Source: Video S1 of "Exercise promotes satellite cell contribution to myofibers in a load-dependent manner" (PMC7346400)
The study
The authors use genetic labelling of satellite cells (muscle stem cells) in mice to ask how much these cells contribute to muscle fibres during voluntary wheel running at different loads. They also use cultured myoblasts to check how the nuclear fluorescent reporter behaves in multinucleated muscle cells.

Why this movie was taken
It belongs to the in vitro co-culture tests of the reporter. Primary mouse myoblasts carrying nuclear tdTomato (nTom+) are cultured with wild-type myoblasts that carry no reporter (nTom-), in low-serum differentiation medium in which myoblasts fuse into myotubes. The co-culture experiment used a 1:4 ratio (nTom+ to WT), presumably also here. Single panel, live epifluorescence; the signal, shown in yellow, is presumably nTom in nuclei (display colour not explained). No second marker for wild-type cells or cell outlines is described. The methods give one picture every 15 min; no clock is printed and total duration is not stated. White arrows were added by the authors. Scale bar 50 µm.

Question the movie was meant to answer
Where is the nTom signal over time, and how bright are individual nuclei, when labelled and unlabelled myoblasts are cultured together and fuse?

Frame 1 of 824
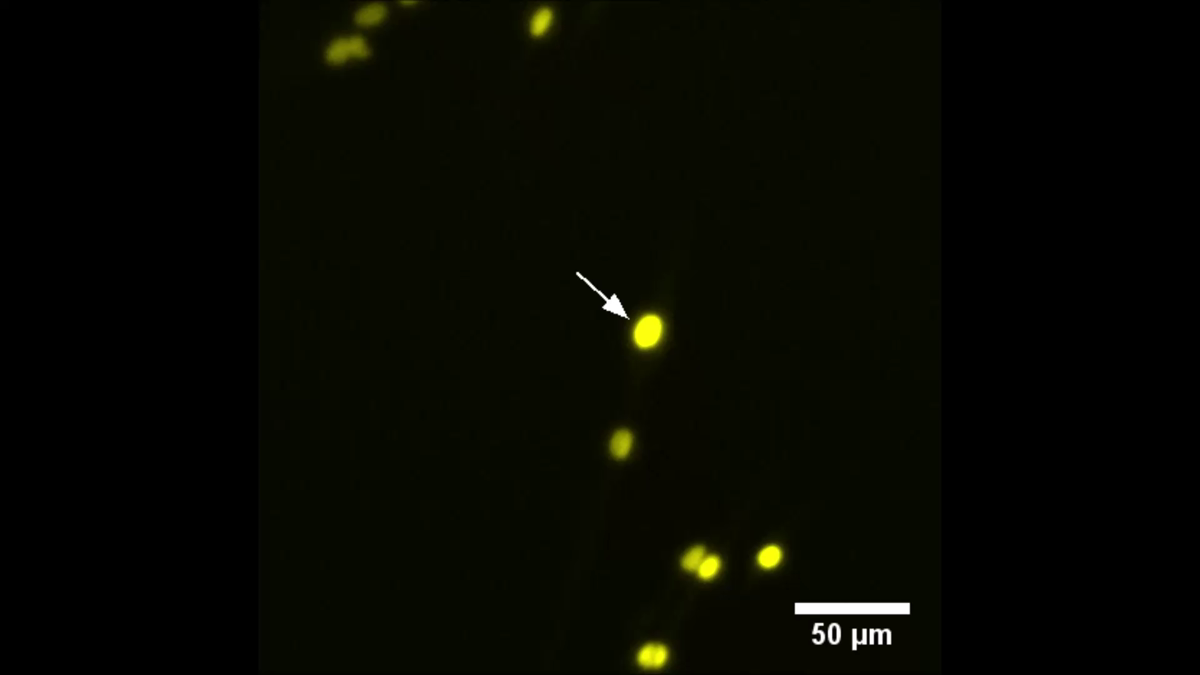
Myoblasts, the dividing descendants of muscle satellite cells, respond to low serum by leaving the cell cycle, aligning and fusing their membranes into myotubes in which many nuclei share one cytoplasm. That sharing is what this experiment tests. Nuclear tdTomato is encoded in the nucleus but translated in the cytoplasm, then carried back through nuclear pores by its localisation signal. In a single cell it returns to its own nucleus. In a myotube, reporter made from one nucleus's mRNA could enter a neighbouring wild-type nucleus, so a glowing nucleus need not carry the reporter gene.

At the start, nTom is concentrated in about twelve oval nuclei, so import is keeping most of the protein out of the cytoplasm. Very faint haze traces the spindle-shaped cell bodies of several labelled cells: short processes at both ends of the arrowed nucleus, a long process trailing from the dimmer nucleus below it, and a band between the lowest pair and its nearest neighbours. The arrowed nucleus has the largest saturated area, but others are clipped too, so their true levels cannot be ranked. The differences among the unclipped nuclei may reflect expression, compactness, focus or reporter already received by fusion. Several nuclei lie in touching pairs, which could be recent sisters, neighbouring cells or nuclei in one cell; the haze beside the lowest pair includes a faint granular patch that could be cytoplasm or an already dim recipient. Wild-type cells, presumably the majority, are invisible, so the dark areas are not necessarily empty, and fusion cannot be judged yet.

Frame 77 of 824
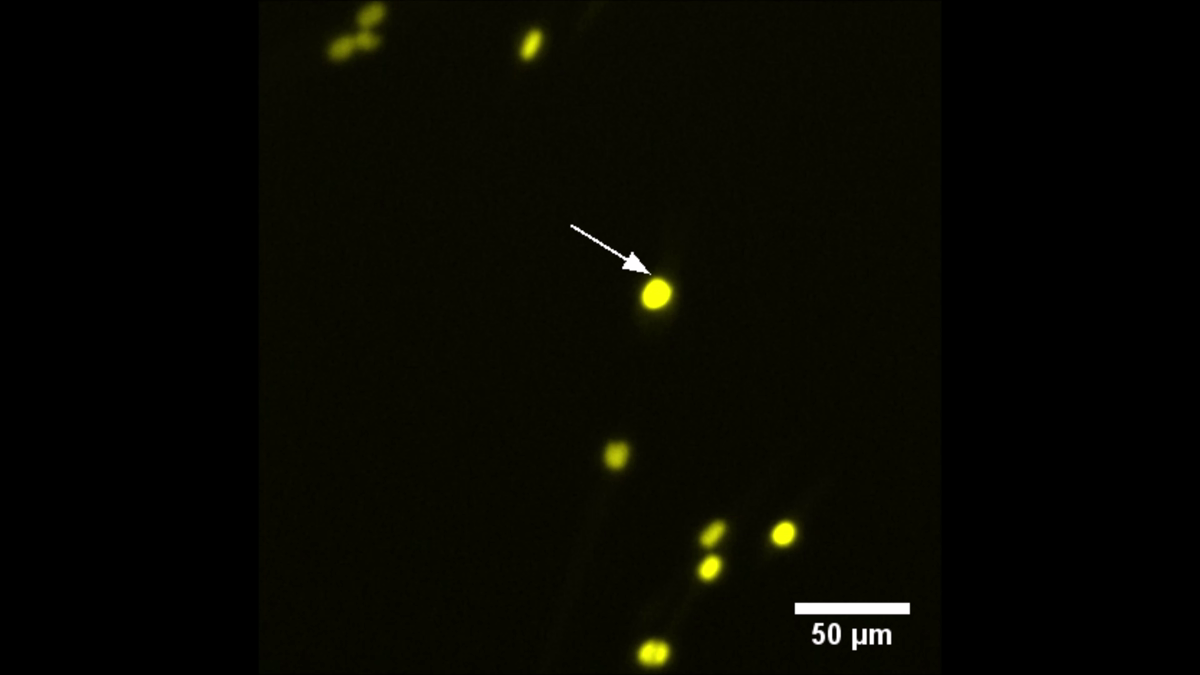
The myoblasts are still moving and rearranging, probably the searching phase in which cells crawl and test contacts before fusing. The nTom+ nuclei travel about 5 to 17 µm in different directions, so this is not stage drift: the arrowed nucleus moves away from its dim neighbour, widening their gap from about 50 to over 70 µm. Crawling cells would carry their nuclei this way, although motors moving nuclei inside a myotube cannot be excluded without outlines. One overlapping pair, above the lowest pair, comes apart to about 15 µm between centres, while the lowest pair and the upper pair stay in contact, so contact alone was not evidence of stable pairing or fusion.

The arrowed nucleus has rounded, and the faint haze along its cell is now shorter, losing its process toward the dim neighbour, perhaps because the cell pulled it in. nTom remains nuclear, dim nuclei stay dim, and no new nucleus lights up, so reporter transfer is not yet visible. The opening image appears to be held, so migration speed cannot be derived from frame count.

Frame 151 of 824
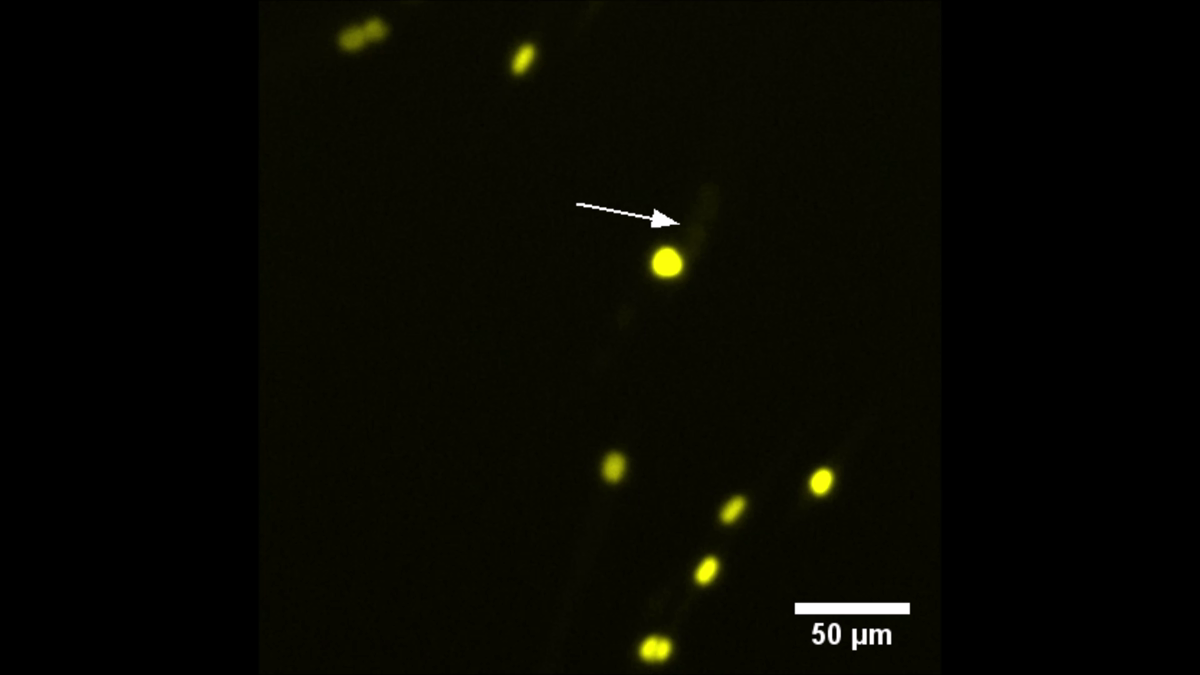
The arrowed myoblast has probably just fused with an unlabelled cell or, more likely, a long unlabelled myotube, so its reporter is spreading through shared cytoplasm. Very faint nTom now extends about 35 µm from the bright nucleus on one side, already slightly beaded, and a thin haze continues at least 25 µm beyond it. On the other side two weak patches lie about 30 and 45 µm away, along the same axis. This is a much longer outline than the short spindle seen before, as expected if the cell joined an elongated myotube. The authors' arrow has shifted from the nucleus to this faint signal. The patches suggest wild-type nuclei starting to import newly made nTom, but a re-extended process holding cytoplasmic reporter could look similar. The donor nucleus, carried about 15 µm along the axis, stays saturated, so loss of its protein cannot be judged.

Elsewhere the nTom+ cells keep migrating: the rightmost nucleus moves nearly 30 µm, and the two beside it separate from about 15 to 29 µm. The lowest pair stays together, while one of the upper trio is gone, probably having crawled out of view. None of these nuclei gains an obvious new glowing neighbour.

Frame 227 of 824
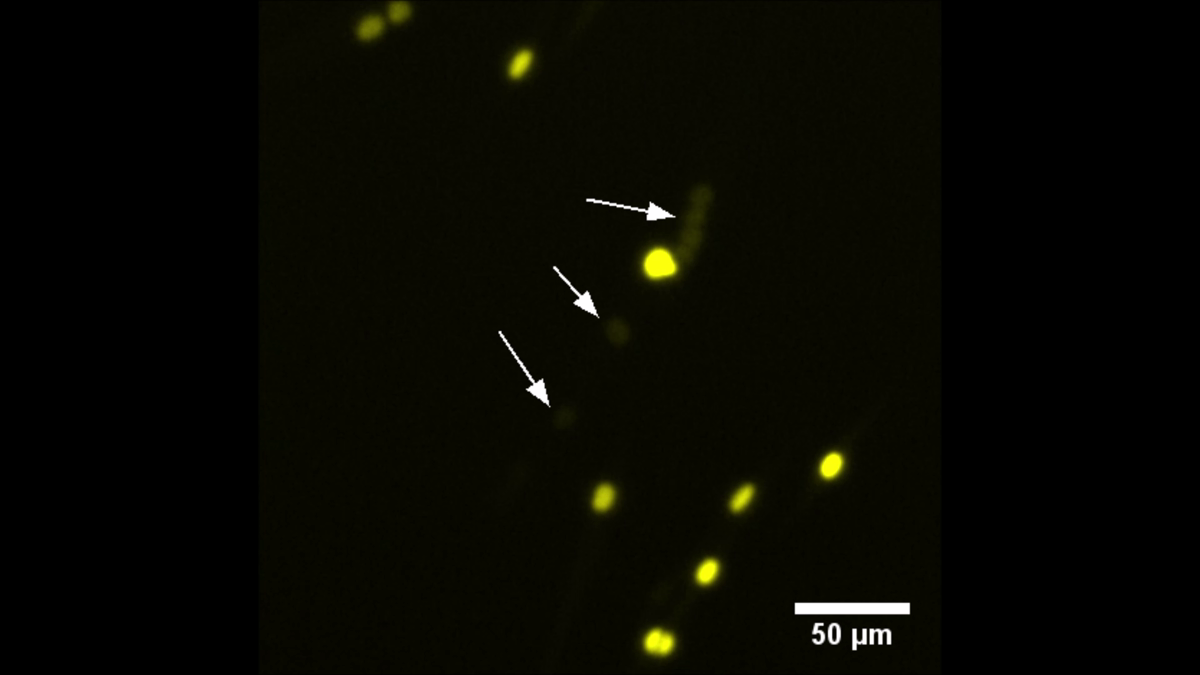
The arrowed nucleus now appears to share cytoplasm with several wild-type nuclei, which are importing its reporter. The faint haze has brightened two- to threefold into a chain of rounded, nucleus-sized bodies, perhaps four, while the nearer weak patch on the other side is now a distinct disc about 10 µm across. A third, fainter disc appears about 80 µm from the donor, and a barely visible elongated body lies some 30 µm farther out. All lie roughly along one line, as nuclei do in a myotube. These discrete discs make a re-extended process holding cytoplasmic reporter less likely.

nTom is weaker in the more distant nuclei, probably because reporter is made near its source and nearby nuclei capture it first, though different fusion times could give the same gradient. Saturation hides any loss from the donor. Its new shoulder may be an overlapping nucleus or deformation.

The dim nucleus below moves another 14 µm away without obviously dimming. The other labelled cells mostly shift position, and the lowest pair stays together. None gains a clear chain of recipients, so spread is not general.

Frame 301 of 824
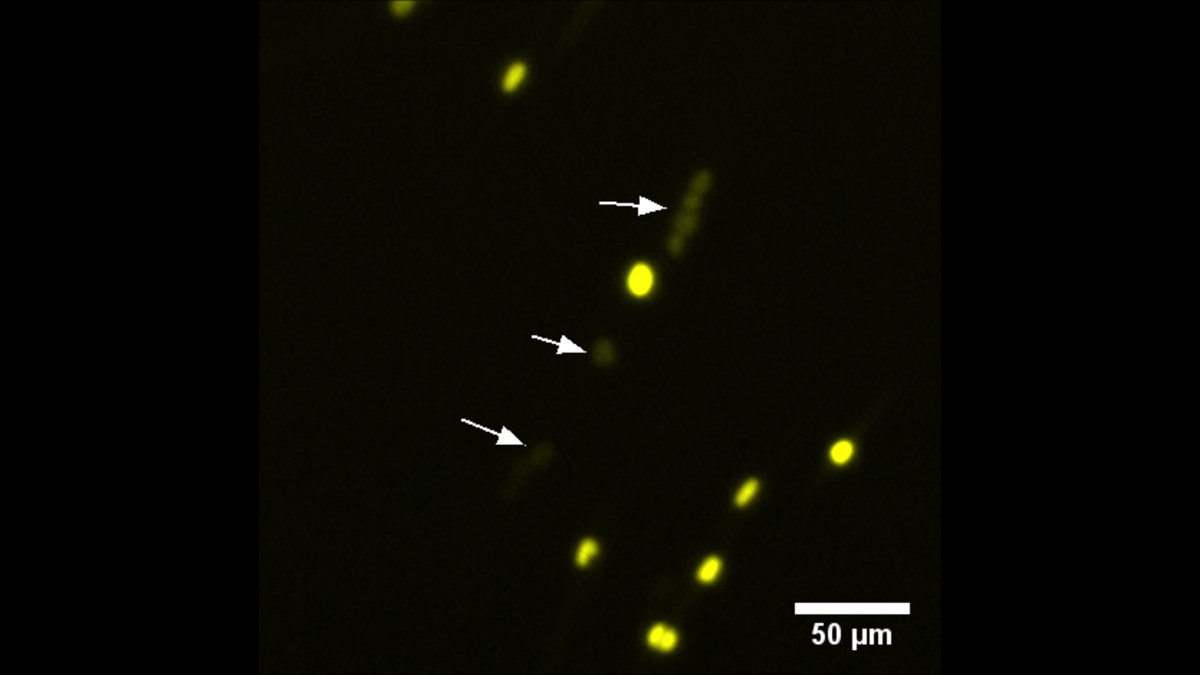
The wild-type nuclei near the donor keep accumulating its reporter while the myotube rearranges them along its length. The chain is about half as bright again, with four bead-like nuclei easier to separate, and the single recipient on the other side has brightened by a similar or larger factor. The gradient persists: the farthest bodies are still weakest.

The donor has moved about 11 µm, opening a gap from the chain and losing its shoulder, so that was a temporary overlap or deformation. The single recipient moved equally far in the same direction, keeping about 35 µm from the donor, as expected if one cytoplasm carries both. The third disc moves about 20 µm outward and draws up to the faint elongated body that already lay beyond it, so together they now look like a disc with a tail; the outer body itself hardly shifts. The whole row, measured to that outer body, lengthens only from about 158 to 170 µm. Most of the change is therefore a nucleus sliding within the shared cytoplasm, probably driven by microtubule motors or local flow, rather than the myotube elongating.

The dim labelled nucleus below travels about 25 µm and becomes notched, yet, like the lowest pair, it has no clear recipients.

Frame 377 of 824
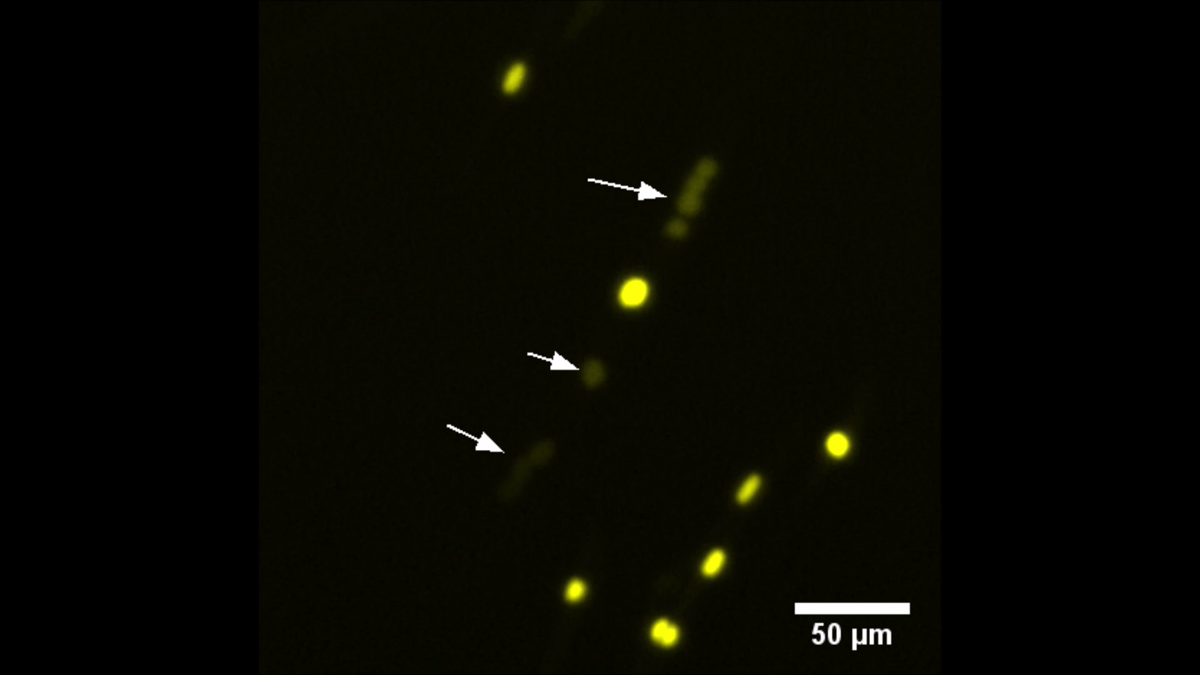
The myotube slides its nuclei in opposite directions while the wild-type ones keep importing reporter. The donor and single recipient shift together one way and the chain moves about 6 µm the other, so the donor-to-chain gap widens from about 22 to 34 µm while the gap between the single recipient and the far nuclei shrinks from about 54 to 42 µm. The nearest chain nucleus lags slightly and separates from its cluster. Because the whole row grows only about 4 µm, to about 174 µm, internal repositioning explains this better than elongation; in cultured myotubes, spreading of nuclei depends on nuclear-envelope microtubules and Nesprin-1, which also binds kinesin-1 (PMC5640514). With the gap open, a very faint band of nTom 15–20 µm wide joins the donor to the chain, the most direct sign here that they share one cytoplasm.

nTom strengthens in every recipient group, and the farthest signal now looks like an elongated body or several nuclei. The chain remains brighter than the single recipient despite similar distances from the donor, so fusion history or overlapping nuclei probably matters as well as distance.

The dim labelled nucleus travels another 17 µm, loses its notch and becomes rounder and brighter at its core, but its total nTom is unchanged. It has compacted rather than made more reporter, so apparent brightness also depends on nuclear shape. It and the lowest pair still show no clear recipients.

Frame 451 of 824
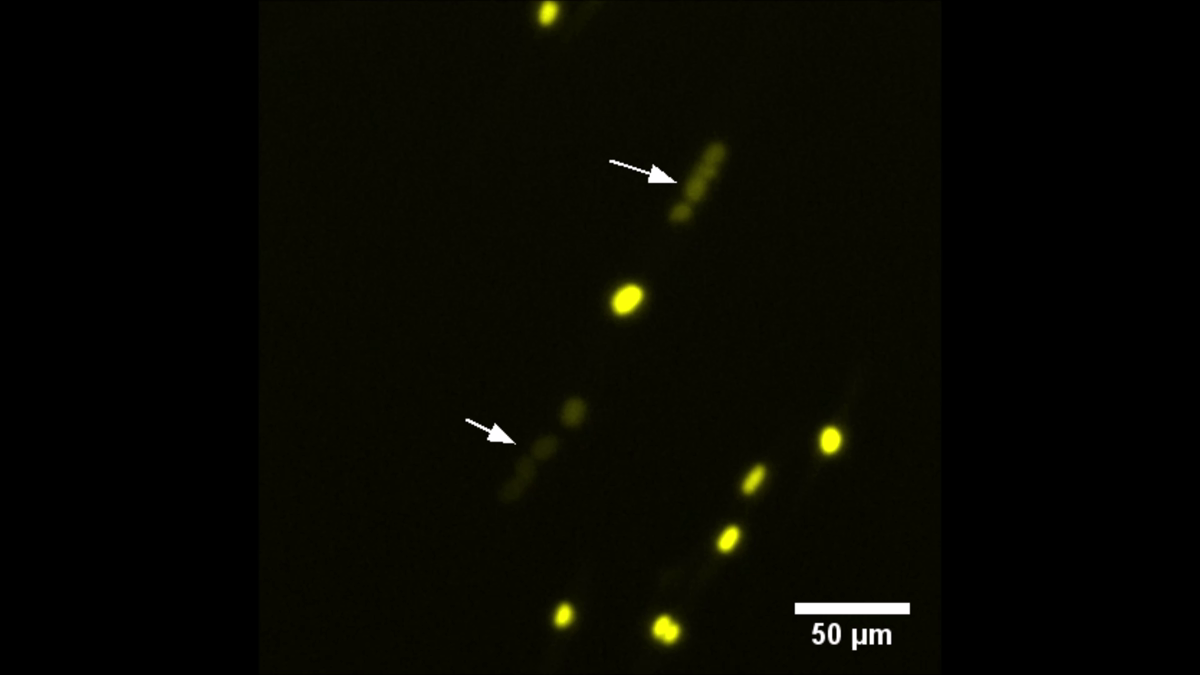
The myotube is still moving its nuclei, now into two groups on either side of the donor. The single recipient travels about 19 µm away from the donor to within about 20 µm of the far nuclei, which barely move. The chain shifts about 7 µm the other way and keeps its order, leaving the donor alone with gaps of about 45 and 55 µm. The overall row grows by about 9 µm, roughly the chain's own shift, so nuclei are mainly sliding within the shared cytoplasm, probably pulled by microtubule motors. The faint cytoplasmic band between donor and chain persists as the gap stretches.

The far signal now resolves into about three nucleus-sized bodies, so the former tail was probably more wild-type nuclei importing nTom. They brighten but remain dimmest, even beside the relocated recipient, suggesting that nuclei retain differences from their earlier position or fusion time. The donor has become oval, perhaps under tension, but remains far brighter.

Elsewhere, the labelled nucleus near the upper edge travels about 32 µm, probably in a crawling cell about to leave the view. The other labelled cells still show no clear recipients.

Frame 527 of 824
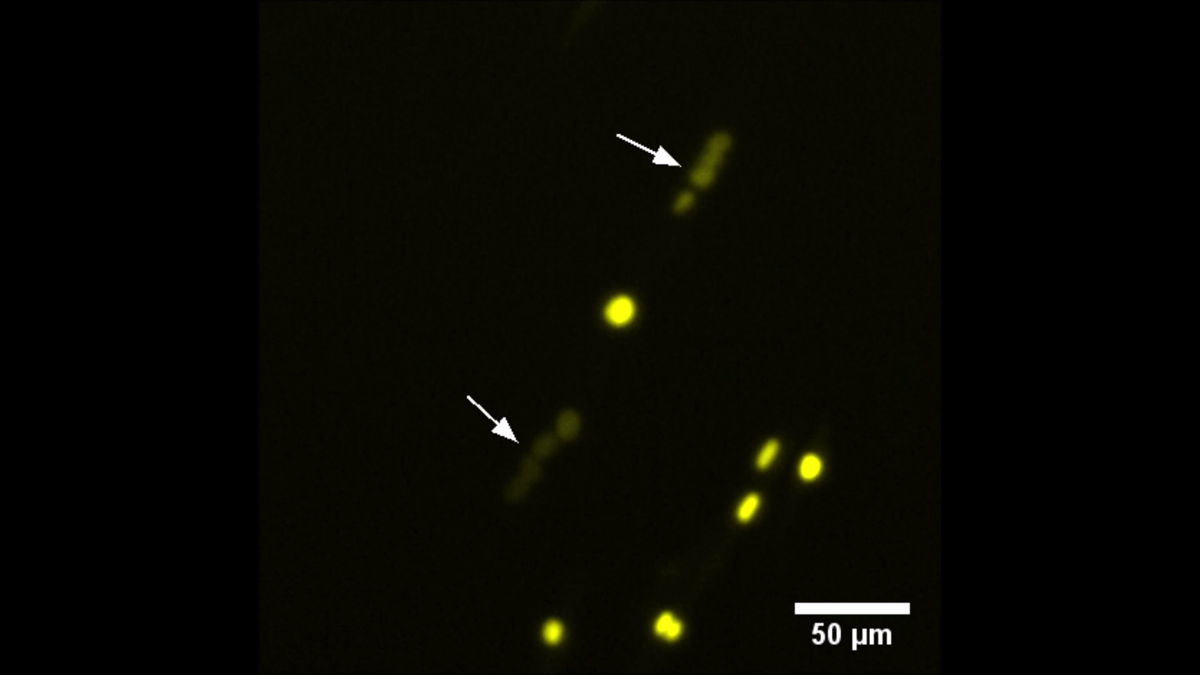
The myotube keeps sorting its nuclei into two groups on either side of the donor, while the wild-type nuclei still import its nTom. The chain slides about 5 µm one way, and the donor and single recipient move about 6 µm the other. The donor-to-chain gap therefore grows from about 45 to 56 µm, while the donor-to-recipient distance stays near 55 µm. The recipient closes from about 20 to 13 µm on the far nuclei, which shift slightly toward it. The overall span barely changes, so motors or local cytoplasmic flow are probably moving nuclei within the myotube. The donor is round again, so its oval shape was transient, and its saturated core has shrunk by about a sixth, a hint that it is losing reporter or becoming less compact.

The chain brightens slightly and the far group by about a quarter, though it remains dimmest: transfer is continuing but far from equal.

Two other labelled nuclei travel 12–16 µm together, about 25–28 µm apart, perhaps in one cell or as aligned neighbours, while the rightmost moves the opposite way. A faint band joins the lower of them to the lowest pair, as it did from the start, so they may already share cytoplasm. Two weak granular patches lie in it but have not brightened as the arrowed recipients did, so they are not clear recipients. The labelled cell near the upper edge has left the view.

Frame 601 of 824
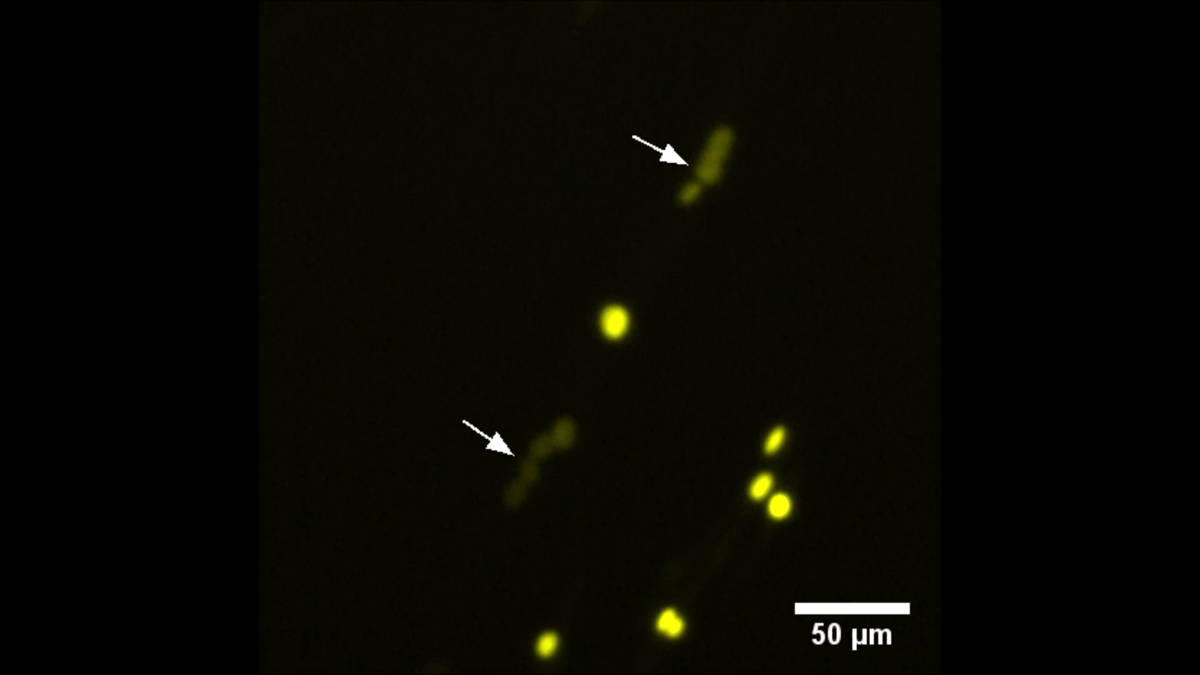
The donor nucleus is losing saturation while the myotube keeps drawing its other nuclei into two groups on either side. Its saturated core shrinks by about a third and it looks oval, whereas the rightmost labelled nucleus is as saturated as before, so bleaching alone is unlikely; some reporter loss, lower expression, a flatter shape or focus could contribute. The chain slides about 3–5 µm one way, while the donor and nearest recipient move about 5 µm the other, still about 53 µm apart. The donor-to-chain gap grows from about 56 to 65 µm, and the recipient closes slightly further on the far nuclei. This again fits motors or flow inside shared cytoplasm. The far group brightens slightly, so wild-type nuclei are probably still importing nTom. A very faint disc also begins to show near the lower edge.

The rightmost labelled nucleus travels about 21 µm to within 12 µm of one of its two neighbours, which move 7–11 µm the opposite way. These may be cells crawling past each other or aligning, but a faint band of nTom runs from the lowest pair up to these nuclei, so nuclei moving through one myotube is a real alternative. The weak patches in that band have not brightened, so their proximity does not demonstrate fusion.

